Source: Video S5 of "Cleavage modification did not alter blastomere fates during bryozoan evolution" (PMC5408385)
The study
The authors film live embryos of the marine bryozoan Membranipora membranacea in 3D over time, trace individual cells by hand, and combine this with MAPK and gene expression data, to compare bryozoan development with that of spiral-cleaving animals.

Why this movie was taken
The embryos are opaque, so animal and vegetal cells were traced in different individuals. This is one untreated embryo (wt2) seen from the vegetal pole, in a single panel: differential interference contrast, grey, no fluorescence, only a few slices in depth shown. It starts at the 2-cell stage. Circles are software overlays marking tracked cells, coloured by generation; black includes the large vegetal blastomeres, blue the surrounding set of twelve outer vegetal cells (12-tets). Other colours are not explained in the caption. Stacks were recorded every 40 s at 15 °C for about a day; the movie has no printed clock or scale bar, and the time per movie frame is not certain.

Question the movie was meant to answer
How do the tracked cells on the vegetal side divide and change position over time?

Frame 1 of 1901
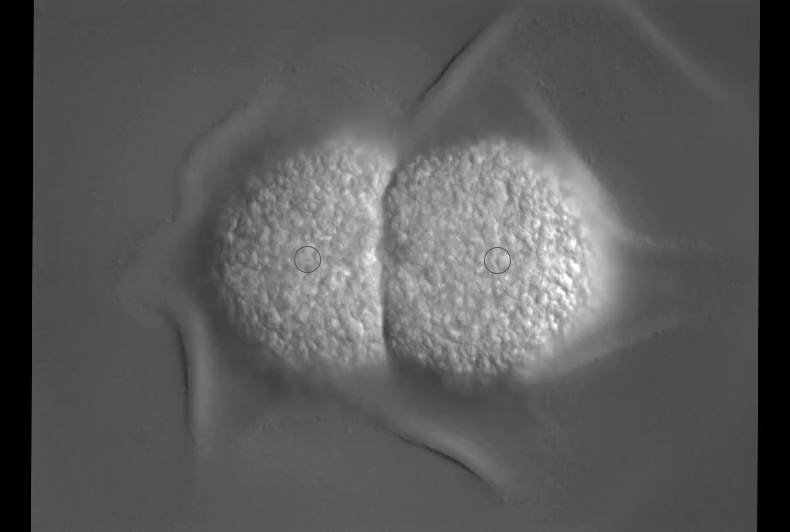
The embryo has finished its first cleavage and sits as two rounded blastomeres, each followed by one tracking circle. It is a bryozoan embryo viewed from the vegetal pole, the side where, in many animals, endoderm and mesoderm originate. Coarse granules, presumably mostly yolk, pack both cells, giving the strong interference contrast and hiding the nuclei, which is why animal and vegetal lineages had to be traced in different individuals. The thin folds and ridges around the embryo are probably the loose egg envelope, within which cleavage proceeds.

Early cleavage typically partitions maternal cytoplasm without growth, so each spindle's orientation decides which daughter inherits which region and which neighbours it meets. The tracking asks how this lineage yields large vegetal blastomeres and the twelve outer vegetal cells around them, and how these cells then move, in an unperturbed embryo that can be compared with spiral cleavers.

For now the cells press together along one straight, deep boundary with notches at its ends, so the furrow looks complete and the sisters adhere. One looks somewhat broader, but a slight tilt or the shallow focal depth could explain that, so I would not infer unequal division. Neither cell shows a new furrow, so both are probably between cleavages.

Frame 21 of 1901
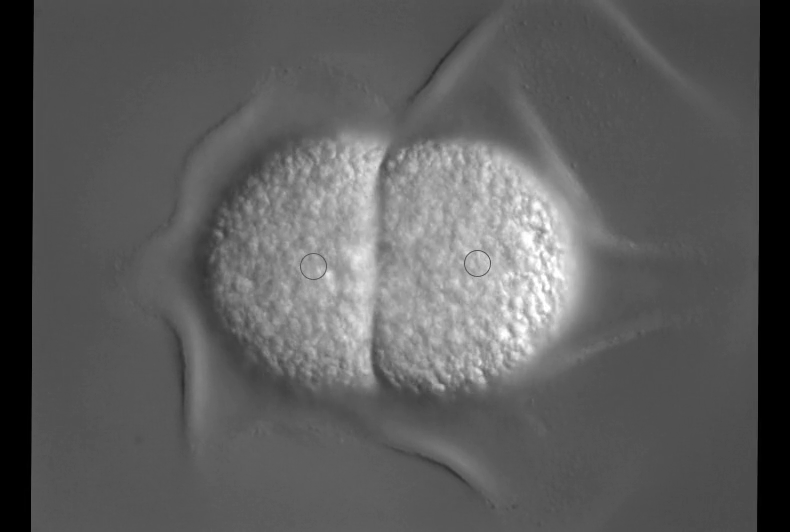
The two blastomeres are settling against each other after first cleavage, exchanging a rounded shape for a broad shared contact. Their boundary lengthens, the notches at its ends become shallower and the right cell's outer side draws inward, so the pair becomes one compact oval and the tracked centres move closer. Most of the change comes early, then slows.

This fits the usual post-cytokinesis relaxation: in other embryos, cells round up under high cortical actomyosin tension to divide, then tension falls, especially at the contact, and adhesion spreads the sisters together. Adhesion and tension are not measured here, and a small tilt or focal shift could contribute, since the cell interiors also look smoother while coarse granules stay sharp near the edges.

The width difference between the sisters has shrunk, supporting the earlier caution about unequal division. Neither has begun a second furrow, so both are probably still preparing for the next cleavage.

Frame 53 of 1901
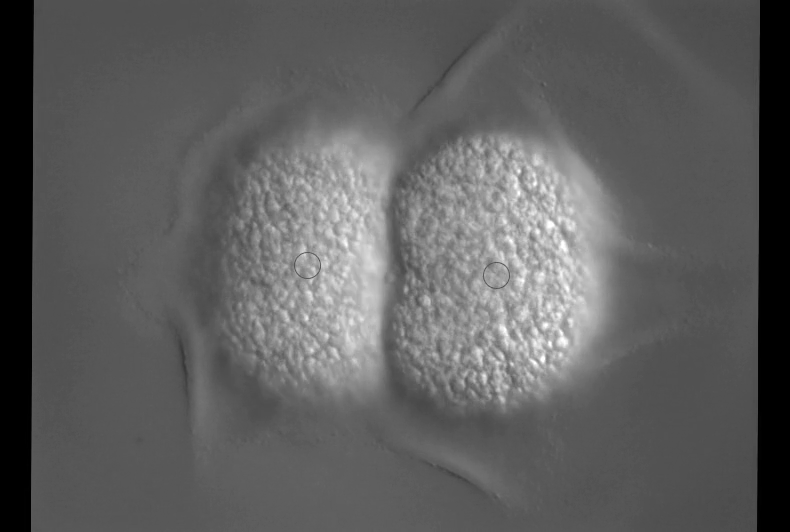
Both blastomeres are probably entering second cleavage, giving up their close fit as they change shape to divide. The right cell lengthens parallel to the first cleavage plane, and its side facing its sister dents inward near the middle. The dent is first visible late in the interval and then deepens, so it is probably an early furrow that would cut at right angles to the first division. In other embryos, anaphase spindle elongation stretches the cell and places a contractile actomyosin ring across its middle; neither is visible here.

The sisters' boundary stays tight and straight at first, then opens into a broader groove as the tracked centres move apart, fastest toward the end. This reverses the earlier settling and fits mitotic rounding, with cortical tension rising and the contact loosening. The left cell shows no clear furrow, but it has blurred, so a tilt or focal shift could hide one and explain its narrower look. Each cell still carries one circle, so division is not complete.

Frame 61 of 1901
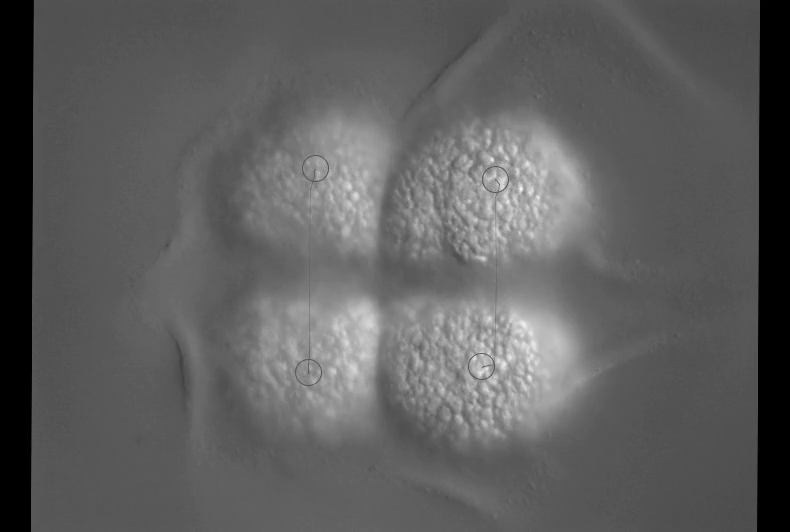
The embryo completes its second cleavage, turning two blastomeres into four. Both cells divide almost together, confirming the suspected furrow in the right cell and suggesting that defocus, or a slight delay, hid the left cell's. Midway, the right cell's furrow has cut in from both sides, leaving a granule-filled bridge nearer its outer side. That bridge then disappears, and the daughters keep moving apart, more slowly. An actomyosin ring probably drives the constriction.

The new furrows line up at right angles to the first, so both spindles probably lay parallel to the old division plane. This gives four similar-sized cells in a square. Many spiral cleavers also reach a four-cell square, so this does not yet separate the two patterns.

The new daughters are rounded, with a wide gap, while the older contact stays close, as expected just after cytokinesis. They may still touch deeper down. A curved crease in one right-hand daughter, beside the new gap, may be cortex folding after constriction.

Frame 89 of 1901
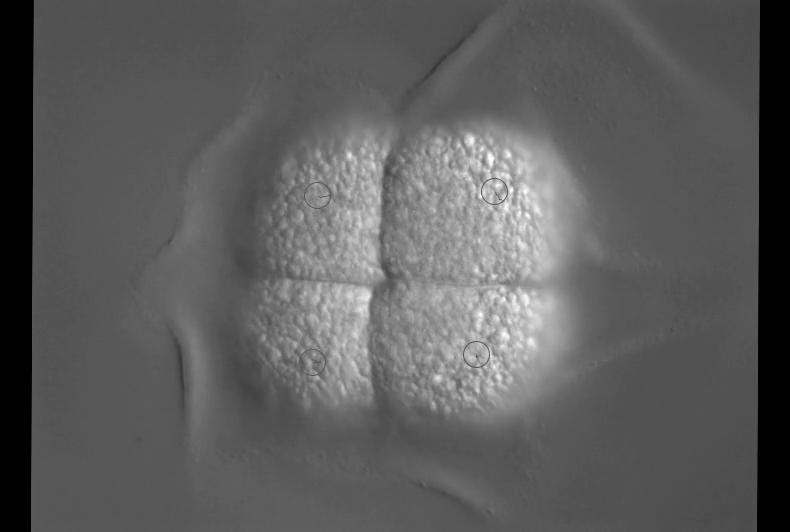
The four blastomeres are closing up into a compact quartet, repeating after second cleavage the settling seen after the first. The right-hand sisters meet first, and their contact then spreads and straightens; the left-hand pair follows, until the wide gap is a thin boundary and the outer contours flatten. As before, falling cortical tension and adhesion between sisters probably drive this. The curved crease beside the gap disappears as contact forms, which supports a transient fold of the cortex.

At the centre, the four cells do not meet at one clean point. The two halves of the first cleavage boundary become slightly offset, so one diagonal pair seems to share a short contact. Such cross-furrows occur in spiral cleavers, but packing of adhesive cells can also produce them, so this is not evidence of spiral cleavage.

The left cells sharpen as the quartet settles, so defocus did contribute to their earlier blur. No third furrow is visible; the cells are probably between divisions.

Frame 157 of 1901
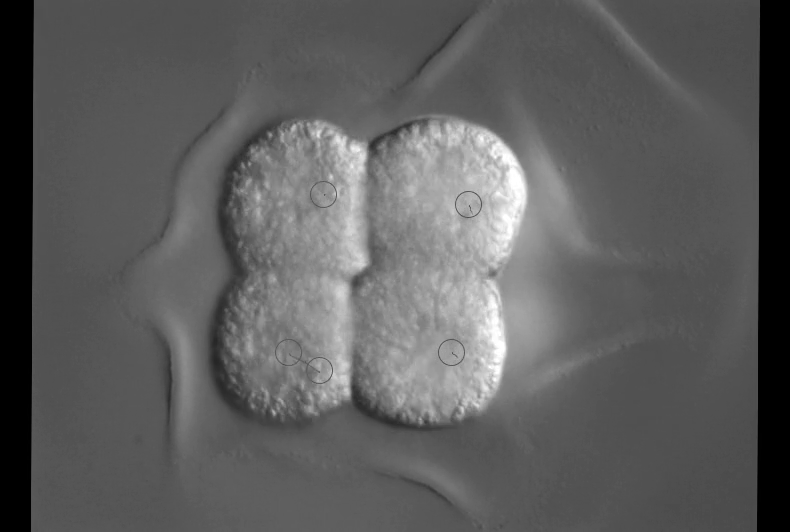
The embryo stays a compact quartet for most of this interval, then enters third cleavage. In the quiet phase the sister contacts become tighter and harder to trace, and coarse granules stay concentrated toward the outer parts of the cells while the area near the centre looks finer, so the cytoplasm is probably unevenly organised.

At the end, the four cells bulge and notches deepen between neighbours, fitting another round of mitotic rounding. The focal plane has probably also shifted, since cell outlines and egg envelope sharpen together, so the speed and size of the shape change are uncertain.

The lower-left cell now carries two linked circles, marking it as dividing, yet no furrow crosses it. The division is probably directed mostly into depth, along the animal–vegetal axis, placing one daughter largely beneath the other. The other three cells still have single circles, so they may be slightly later. The offset at the centre persists, indicating a stable contact pattern.

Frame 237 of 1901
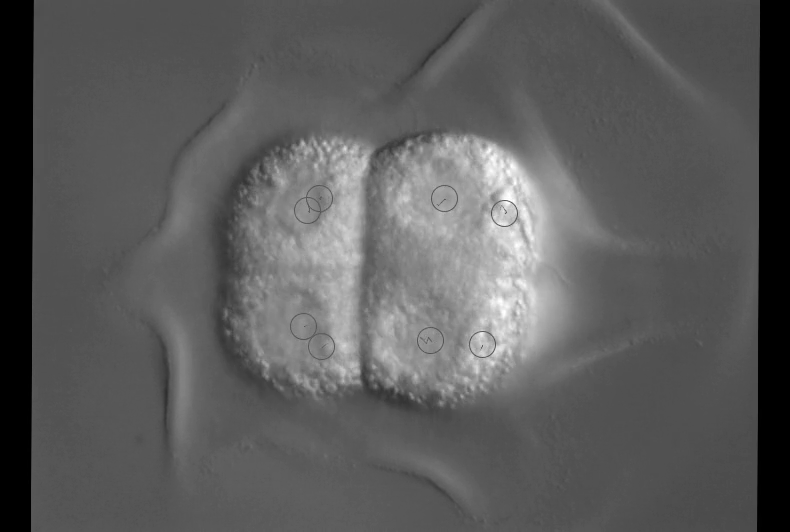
The embryo completes third cleavage to reach eight cells, then compacts. The lower-left cell was only slightly ahead: soon all four lineages carry paired circles, yet no new furrow splits any cell face-on. The left pairs nearly overlap by the end, which strengthens the case for division into depth, giving a vegetal tier over an animal tier. The right pairs stay farther apart, one daughter near the outer margin where a granular crease appears; perhaps the tiers are tilted there and the deeper daughters show at the edge.

The notches between upper and lower neighbours then fill gradually and the outline shortens into a rounded block, again probably through lower cortical tension and spreading adhesion. The central offset straightens out, so my view of it as a stable contact pattern was wrong, at least in this plane.

Late on, smooth, granule-poor discs become clear in several cells, close to tracked centres. These are probably re-formed interphase nuclei excluding yolk, so the cells are between divisions.

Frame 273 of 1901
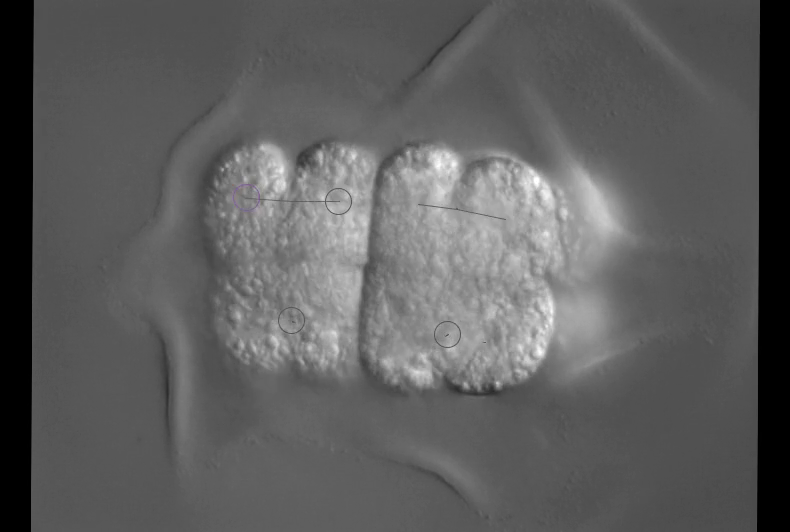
The embryo enters fourth cleavage, and its four vegetal cells begin splitting into inner and outer daughters. The smooth discs fade well before any furrow appears, supporting their reading as interphase nuclei and suggesting nuclear envelope breakdown. Late in the interval, clefts cut in quickly from the free ends of the four cells. They are deeper in the two upper cells, while the lower cells show only notches, so division is slightly staggered.

The furrows run parallel to the first cleavage plane, so the spindles probably lie across it, as described for this species (PMC5104510), and the embryo lengthens that way toward a two-by-four vegetal array. The upper-left outer daughter gets a new marker while its inner sister keeps the general marker its mother carried, an early inner–outer separation. The offset where the four cells meet, nearly gone at the start, returns in the same direction as the cells round up, so it may depend on rounding and packing.

Earlier, the upper-left quadrant briefly bulged and then relaxed; perhaps a deeper animal cell was changing shape or dividing, or focus shifted. One circle per quadrant disappears during the interval, probably as animal cells are dropped from tracking, so I cannot confirm a sixteen-cell embryo.

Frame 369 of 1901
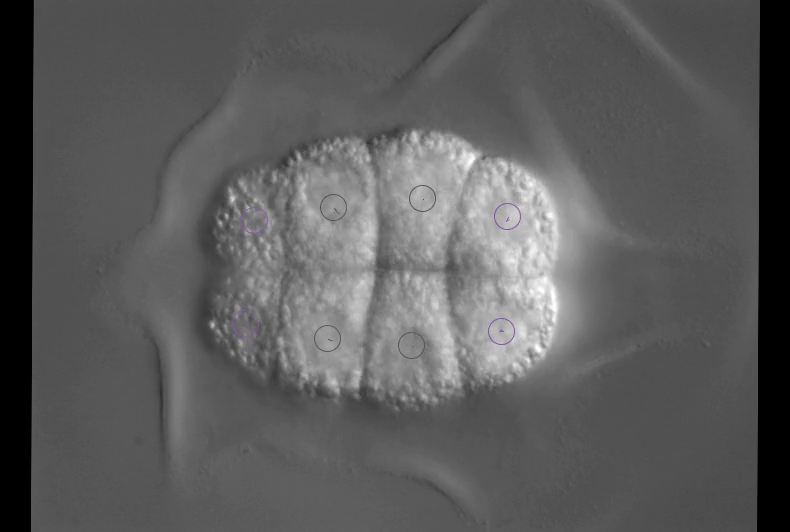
The embryo finishes the vegetal part of fourth cleavage early in the interval, then compacts without dividing again. The lagging lower cells catch up, so all four quadrants now have an inner and an outer daughter, giving a two-by-four vegetal array. The inner four keep the general marker used since the two-cell stage, while the outer four share a new one, extending the inner–outer split to every quadrant. The animal side stays out of view, so sixteen cells remain likely but unconfirmed.

The rounded daughters then press together more slowly. Clefts close and the array shortens along its long axis while the inner cells extend away from the midline; some become wedge-shaped, narrower centrally. Falling cortical tension and spreading adhesion probably drive this again, turning a stepped block into a smoother oval.

Smooth discs gradually reappear near the tracked centres, clearest in the inner cells, with coarse granules displaced toward the cell margins. These are probably re-formed interphase nuclei, matching the absence of new furrows.

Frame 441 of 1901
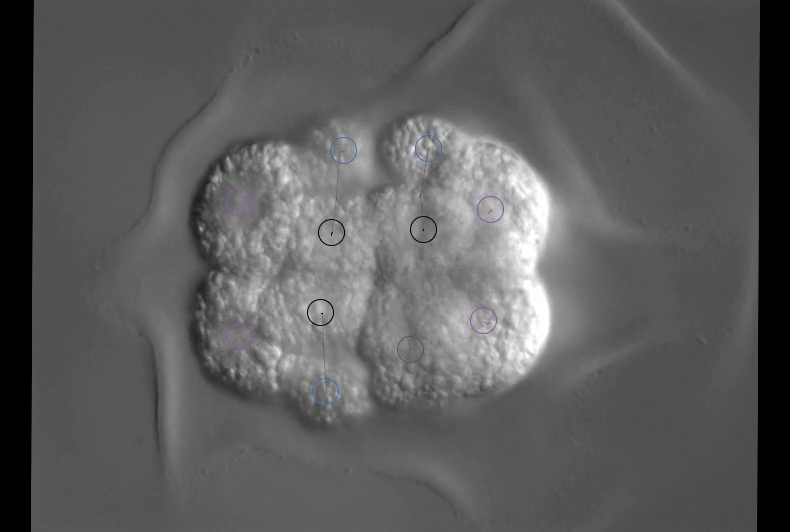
The embryo begins fifth cleavage on its vegetal side, and the inner cells split off the first of the twelve outer vegetal cells. Through most of the interval the eight cells stay packed in a blocky array; the smooth nuclear discs of the inner cells gradually blur, consistent with mitotic entry, though focus also drifts.

Late and quickly, three of the four inner cells divide toward and away from the midline, so their spindles probably lay at right angles to those of fourth cleavage. The inner daughters, now large vegetal blastomeres, gather near the vegetal centre, while their sisters bulge outward with the 12-tet marker. These sisters look smaller, but some lie out of focus, so unequal division is only suggested.

The fourth inner cell still has one marker and no clear furrow. The four outer cells are undivided, and the upper-left one still shows a smooth disc, so they probably cycle later. If each divides once, their eight daughters plus four from the inner cells would make twelve.

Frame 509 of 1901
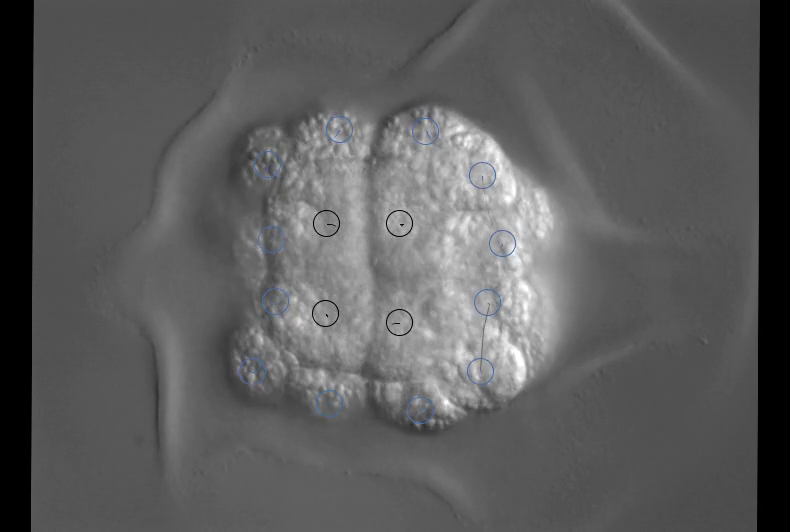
The vegetal side completes fifth cleavage, surrounding four large vegetal blastomeres with the full set of twelve outer vegetal cells. The lagging fourth inner cell divides early, so all four inner cells have now given one blastomere and one outer cell. The 12 tracked cells then compact: clefts close, the array narrows across the first cleavage plane, and the large blastomeres broaden against their neighbours. Adhesion and falling cortical tension probably drive this again.

The four original outer cells wait, then divide quickly and almost together at the end, bringing the tracked cells to 16. Their daughters separate parallel to the first cleavage plane, matching the inner cells' division axis. This confirms the predicted eight plus four, and that outer cells cycle later, by roughly 60 frames.

The ring cells look clearly smaller than the central blastomeres, strengthening the case for unequal inner-cell division, although depth hides part of some cells. The arrangement is nearly mirror-symmetric about both early cleavage planes, with no obvious spiral offset. Blurred cells emerging along the right edge are probably animal cells; 32 cells in total remains unconfirmed.

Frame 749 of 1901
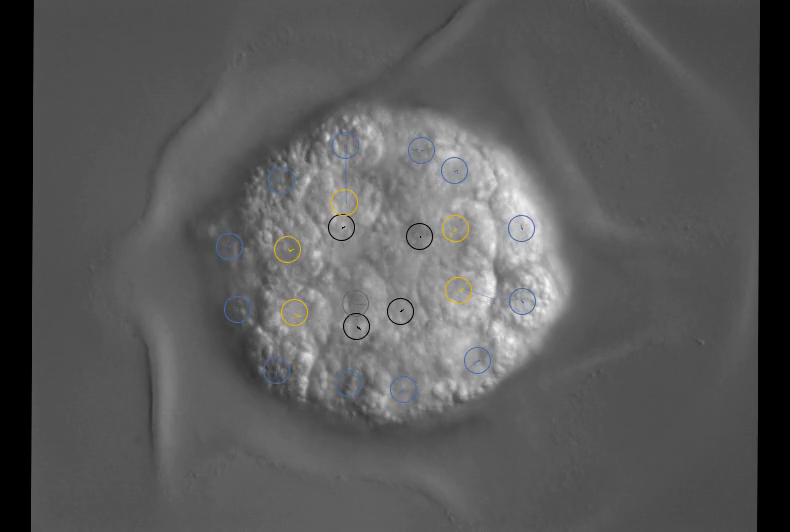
The vegetal side rests for most of this interval, then enters sixth cleavage, with several outer vegetal cells dividing toward the centre. During the pause the stepped outline compacts into a smooth, round mass, and smooth discs, probably interphase nuclei, return near many tracked centres.

By the end, five of the twelve have each gained an inner daughter with a new marker, while the outer daughter keeps the 12-tet marker. These are the two middle cells on each of the left and right sides, plus one upper cell. On the right, a sharp cleft separates rounded inner daughters from their outward-bulging sisters. The spindles therefore probably lay radially, turning the single ring into an inner and an outer tier. The other seven remain undivided.

The lower-left large blastomere also gains a faint second circle, nearly overlapping the first, suggesting division into depth. It could be an early step in placing cells inside, but no blastomere has visibly sunk inward yet.

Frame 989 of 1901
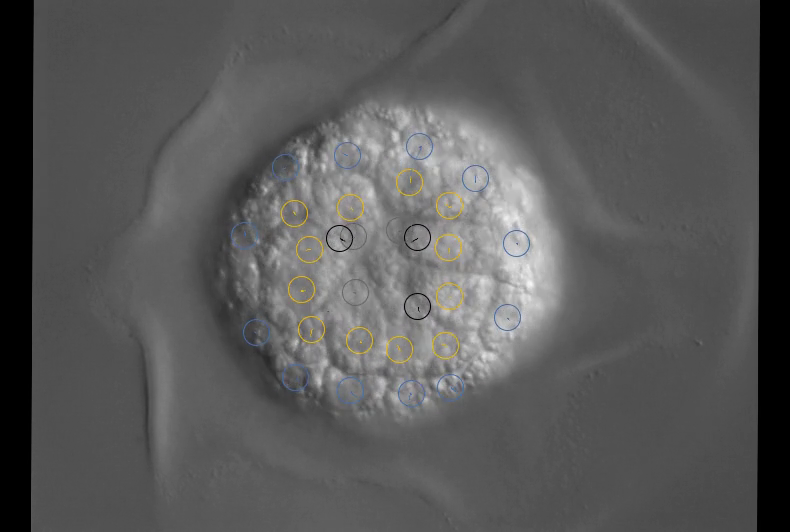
The vegetal side completes sixth cleavage, turning its outer ring into two tiers of twelve, and the inner tier then draws inward around the large blastomeres. Eleven of the twelve outer vegetal cells have an inner daughter within the first third of the interval, confirming radial spindles; at the lower margin a curved crease separates the tiers. The last, at the upper edge, gains one only near the end, though its depth may have delayed tracking.

Two more large blastomeres gain faint partner circles soon after the lower-left one. The upper-left partner lies almost exactly over its sister, which fits division into depth, but the upper-right pair separates sideways in the plane by about one circle width and then drifts further apart, so the division axis is not the same in every quadrant. The lower-right blastomere stays undivided throughout. The lower-left loses its dark circle late; it may have left the tracked plane or simply been dropped.

Later and more slowly, the inner tier narrows and a shaded groove opens between the blastomeres. This fits early internalisation, perhaps the start of gastrulation, with inner-tier cells closing over sinking blastomeres. However, a focal shift could also deepen the groove, and three blastomeres still carry dark circles at the centre.

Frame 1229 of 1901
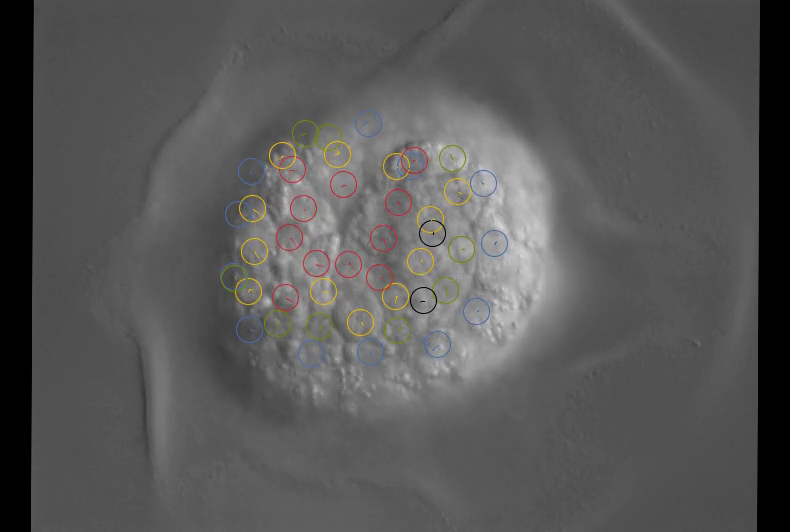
The embryo is probably internalising its large vegetal blastomeres, while radial divisions on the vegetal surface supply the cells that cover them. Inner-tier cells bud new innermost daughters toward the centre, beginning on the right and soon followed by the left and lower sides; eleven are marked by the end. A smaller set of nine new markers appears between the two original tiers, linked to outer-tier cells, so these also divide radially.

The lower-right large blastomere, the only one without a partner, now divides near frame 1121, some 360–390 frames after the other three. Its daughters are tracked far apart in the plane: one lies beside the groove and is soon lost, the other moves outward to the right. One quadrant therefore runs much later than the rest, perhaps because it has a different fate, but nothing here identifies the quadrant.

The new innermost cells line a deepening groove. Those from the lower side draw together across the midline, while the groove stays open above. Only two dark circles remain, both on the right: the upper-right blastomere and the late divider's outer daughter. Surface-cell circles come to overlap them, as expected if they lie underneath, which favours gastrulation over a focal shift alone. Apical constriction and spreading neighbours cannot be distinguished here, and the tracked array shifts within the embryo late on, so tilting probably adds to the movement.

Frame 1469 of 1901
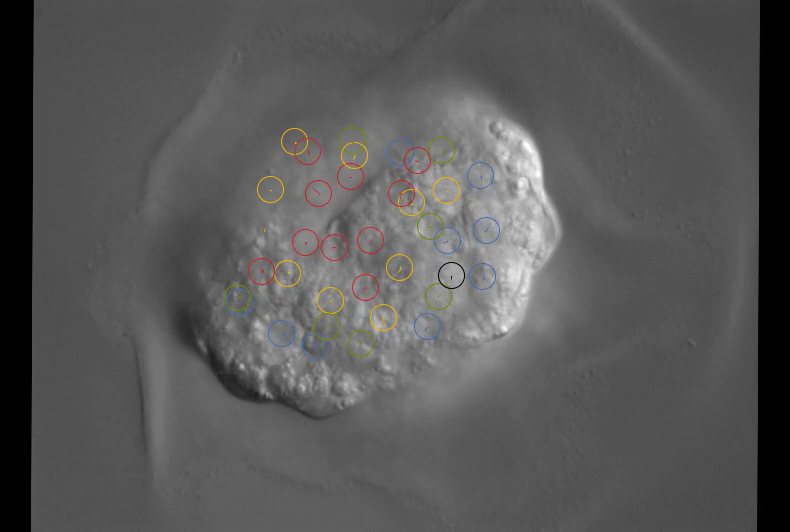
The vegetal surface continues to close over the internalised cells while the whole embryo loses its roundness. In the middle of the vegetal field, innermost-tier cells from the two sides converge until three lie nearly side by side across the midline. The pair flanking the upper groove stays about as far apart, so closure seems to progress from the lower side upward. The two large blastomeres shift further from the groove, beneath surface-cell markers. One marker disappears, and the other ends near the right-hand outer tier, which again suggests a deep position, although the missing cell's fate is unknown.

First slowly, then clearly in the second half, the embryo lengthens diagonally: a granular lobe protrudes at the lower left, the lower-right side flattens and the right edge becomes angular. This may reflect tissue rearrangement, but the upper-left cells blur and several markers vanish, so tilting contributes. Early ciliary beating could rotate the embryo, though no cilia are visible. No new wave of division is apparent, apart from one possible extra outer-tier cell on the right.

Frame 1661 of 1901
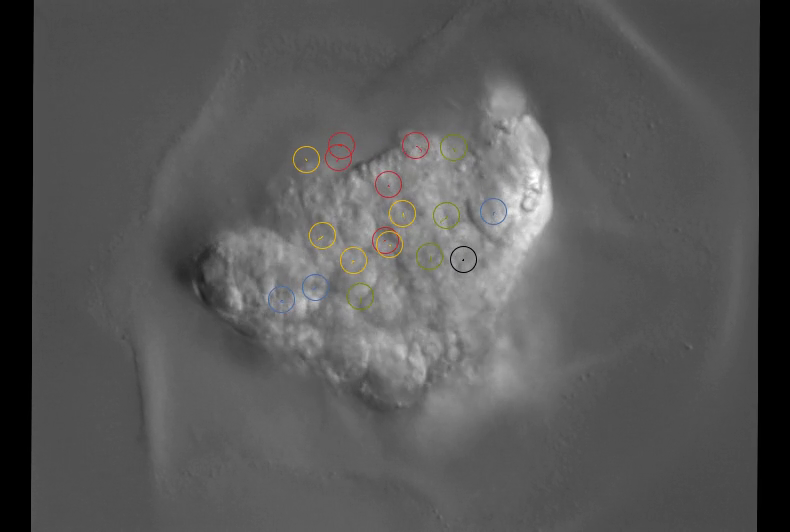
The embryo is changing from a compact mass into a lobed, roughly triangular body, while some surface cells still divide. Very early in the interval the right-hand cell of the trio across the midline splits, and at least two inner-tier cells, one on each side, do the same; another inner-tier cell near the upper groove follows midway, and one intermediate cell beside it a little later. Cleavage therefore continues alongside tissue-level shaping.

The outline narrows gradually. Late in the interval a notch sets off the left granular lobe, a second lobe bulges at the lower side, and the upper-right corner extends. Inside the right margin a rim separates from the central mass, perhaps an outer epithelium over internalised cells. In this species the larva is a flattened, triangular cyphonautes, so this may be early larval shaping, but tilting contributes: the upper-left tracked cells now lie over a blurred region.

A small round bulge appears abruptly at the upper right and then blurs. It could be a protruding or extruded cell.

Tracked cells fall from 36 to 18, and the midline trio is no longer followed together, so I cannot test whether closure finishes upward. Such losses need not mean cell death or internalisation. The one tracked large blastomere moves little while surface cells shift around it, consistent with a deeper position.

